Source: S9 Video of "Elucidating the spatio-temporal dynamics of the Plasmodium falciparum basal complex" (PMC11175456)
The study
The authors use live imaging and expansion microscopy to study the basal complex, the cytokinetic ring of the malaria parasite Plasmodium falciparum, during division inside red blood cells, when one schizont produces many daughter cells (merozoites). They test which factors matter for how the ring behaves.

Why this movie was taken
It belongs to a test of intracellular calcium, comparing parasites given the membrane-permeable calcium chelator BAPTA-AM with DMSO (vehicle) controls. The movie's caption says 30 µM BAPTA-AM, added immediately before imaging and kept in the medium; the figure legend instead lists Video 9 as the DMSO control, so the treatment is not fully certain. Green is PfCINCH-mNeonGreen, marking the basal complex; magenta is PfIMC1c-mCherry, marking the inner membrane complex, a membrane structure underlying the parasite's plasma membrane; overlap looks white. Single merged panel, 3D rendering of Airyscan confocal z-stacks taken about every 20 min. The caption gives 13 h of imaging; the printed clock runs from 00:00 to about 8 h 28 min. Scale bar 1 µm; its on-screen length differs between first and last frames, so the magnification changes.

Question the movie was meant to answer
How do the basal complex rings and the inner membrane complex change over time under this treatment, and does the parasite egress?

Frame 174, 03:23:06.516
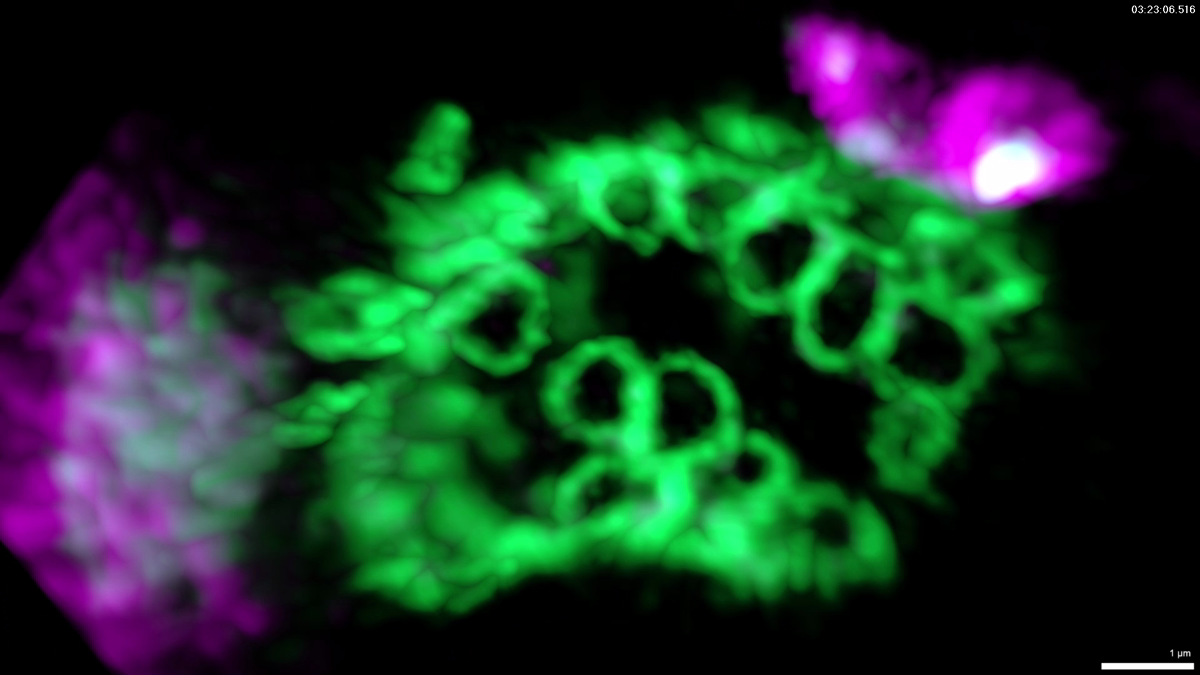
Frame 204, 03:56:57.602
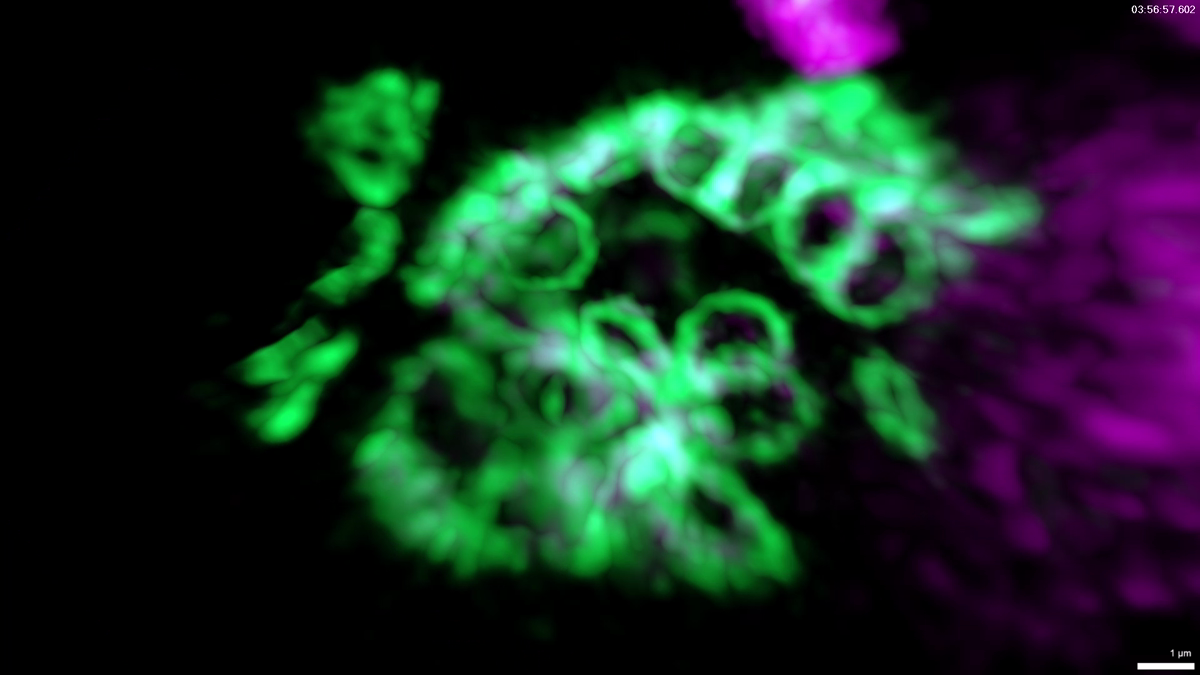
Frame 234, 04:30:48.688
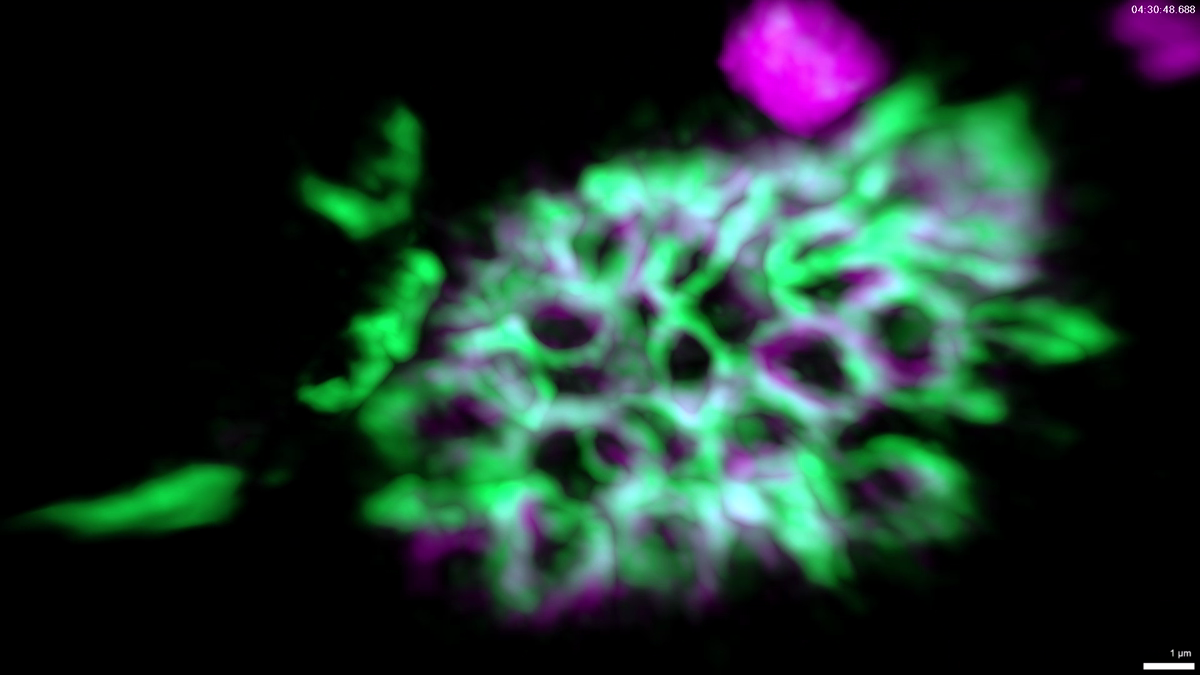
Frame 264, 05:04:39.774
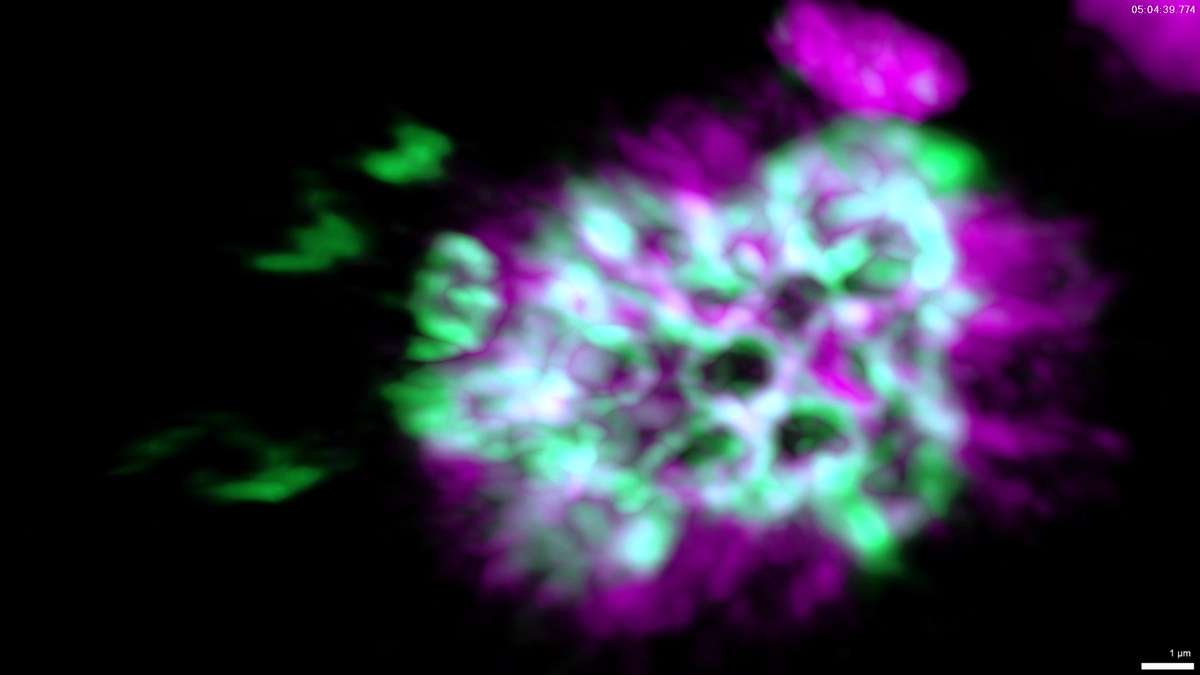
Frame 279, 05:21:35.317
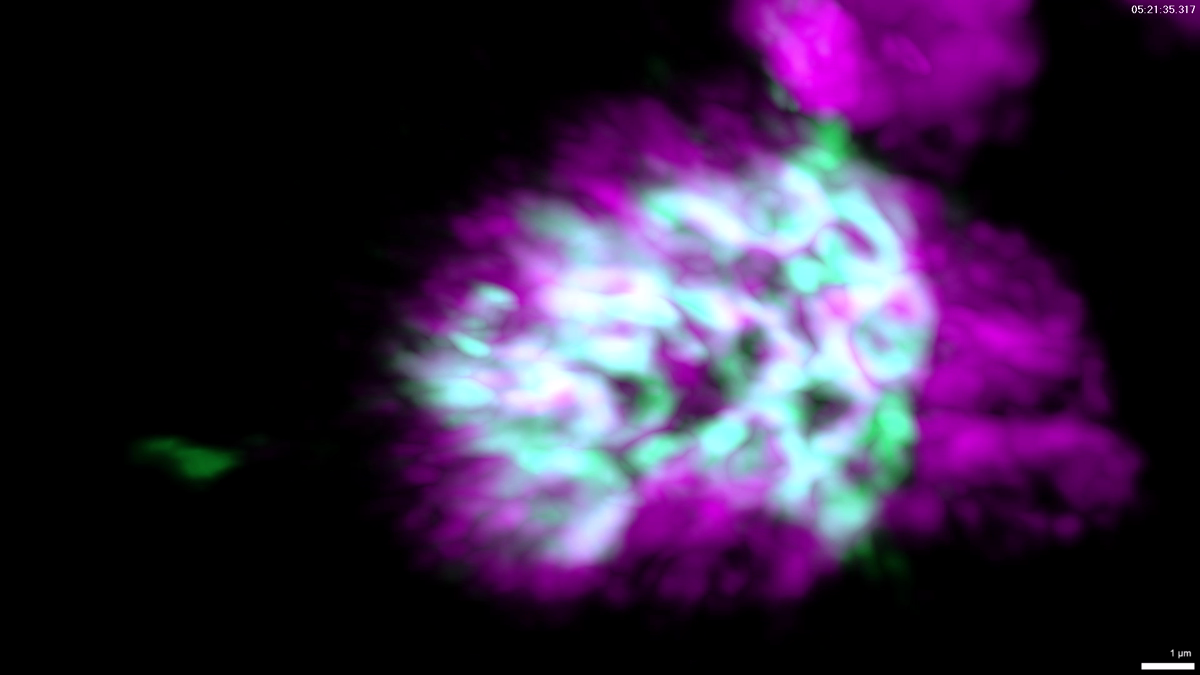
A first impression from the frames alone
Ring widening stops at about the time PfIMC1c first reaches the rings. Seen: PfCINCH rings widen from about 1 h 42 min to 3 h 23 min with almost no PfIMC1c. They then hold about 0.85-0.9 µm (through the wall, opening magnification) while PfIMC1c climbs on the ring walls, until narrowing may begin near 5 h 05 min. Inference: expansion can happen with little of this alveolin, and its arrival may stiffen the daughter's edge and set the maximum ring diameter. Alternatively both events simply mark the widest part of the merozoite, or sensitivity hides earlier PfIMC1c. One cell shows coincidence only.

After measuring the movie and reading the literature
IMC1c appears on malaria rings near full width
In 4 of 4 filmed malaria parasites in which the moment could be seen, the rings that outline daughter cells had already widened before the skeleton protein IMC1c became visible on them; whether IMC1c has any part in ending the widening is untested.

The test that would decide cause, measuring ring width after PfIMC1c depletion, cannot be run on these movies. What follows is about timing only.

Each daughter of a malaria schizont is outlined by a membrane skeleton whose leading edge carries a PfCINCH ring that first widens, then closes. The claim was that widening stops as the alveolin PfIMC1c arrives, and that arrival may cause the stop.

In S9 the widening is real: rings stay near 0.65-0.7 µm to step 8, then reach 0.85 µm (automatic) or 0.95-1.0 µm (hand-seeded) by steps 12-13. Red on the ring walls is a fixed fraction of green to step 10, so earlier faint red rings are bleed or colour mapping; it rises slightly at steps 11-12 and strongly from 13. The stop itself is weakly timed: the break interval covers the whole searched range, and both estimators peak at step 17, when PfIMC1c is abundant and fits are poorer. Narrowing near 5:05 is not shown. The printed bar almost halves while the image does not shrink, so absolute sizes are approximate.

Widening before visible PfIMC1c is seen in 4 of 4 cells with visible onset: S9, S7 and S10, and S8. S5 and S6 start too late. Onset comes near the widest stage in S9 and S10, up to several steps after it in S7, and about 4-5 steps after in S8. S8 is the only cell that speaks clearly against arrival as the trigger, and it is drug-treated, not zoom-corrected and spans a camera turn. S10's widening after onset is only about two standard errors, and its later swings (72 to 88 px) show how far the measurement can drift.

The most economical inference is that PfIMC1c loading is another mid-segmentation event, at the stage when PfMyoJ completes its ring. A detection threshold or the PfIMC1c tag could shift or distort onset.

The source passages I read do not state this timing, but Fig 9B,G shows it: green-only rings of 0.7-0.8 µm in 2 of 2 'pre-contraction' cells, PfIMC1c-positive rings near 1 µm in 2 of 2 'early-contraction' cells. Proteins joining the widest ring (PMC10317984) and late IMC1c recruitment in P. berghei (PMC4200347) are known. What remains new is small: the step-by-step timing in four cells.

Side result: S9 matches the DMSO row of Fig 9A and S10 the BAPTA row, so the two video captions appear exchanged.

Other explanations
1) PfIMC1c arrival stiffens the edge and sets maximum width. Untested. For: onset within about 1-2 steps of flattening in S9. Against: 1 of 4 cells (S8, drug-treated, uncorrected zoom) looks flat about 4-5 steps before onset; S10 hints at widening after onset but weakly; S7 and S9 do not discriminate. Only a few per cent of the later signal is present in S9 at step 12. About 10%.

2) PfIMC1c present earlier but below display threshold. For: red is clipped to zero in S7; older neighbours are far brighter. Against: S9 red/green is constant for about 10 steps, then rises steadily. Could move onset by a step or more; about 20-25%, and can coexist with the main reading.

3) The long plateau is an effect of projection, crowding or zoom. For: Fig 5C,D shows a peak followed directly by contraction; the bar is unreliable; fits merge walls after step 13. About 35% that the flat stage is exaggerated.

4) Tag effect: a C-terminal HA tag on PfIMC1c makes PfIMC1g basally enriched; mCherry could likewise alter early localisation. Untested.

5) BAPTA effect in S9: unlikely. This cell closes its rings and its daughters separate as in the DMSO row of Fig 9A; S10 keeps open rings to about 10 h as in the BAPTA row. The two video captions appear exchanged.

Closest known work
Nearest: PMC10317984 (passages opened): PfMyoJ and PF3D7_0214700 are recruited when the ring is widest (0.92-0.93 µm, about 46 hpi), with a rubber-band 'maximal stretch' discussion. Same stage and ring, different proteins.
PMC4200347 (passages opened): P. berghei IMC1c joins the cortical network after pellicle formation in ookinetes and sporozoites; in blood stages cytoplasmic until mature schizonts. Same late-IMC1c idea; no ring width.
PMC11175456 (source, passages and figures opened): same cells; arrival against diameter only for PfMyoJ/PfSLACR, PfIMC1c shown without comment.
PMC12465100 (passages opened): PfIMC1c knockdown and localisation; no ring diameter in what I read.
PMC10653860 (passages opened): PfIMC1c loss lethal; tag caveat.
PMC5388192 (abstract only): IMC1c palmitoylation mutants have reduced tensile strength.
Left as new: a per-step timing of PfIMC1c on PfCINCH rings in 4 cells.

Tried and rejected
Printed scale bar for micrometres (inconsistent with image scale). Faint early red rings as PfIMC1c (bleed or colour-map constant). Broken-line timing of the stop (uninformative interval). Late automatic fits and rotating-camera steps (too few or false rings). My first claim that S10 keeps widening after onset is downgraded to a hint (about two standard errors). S7, S8 and S10 left in pixels.

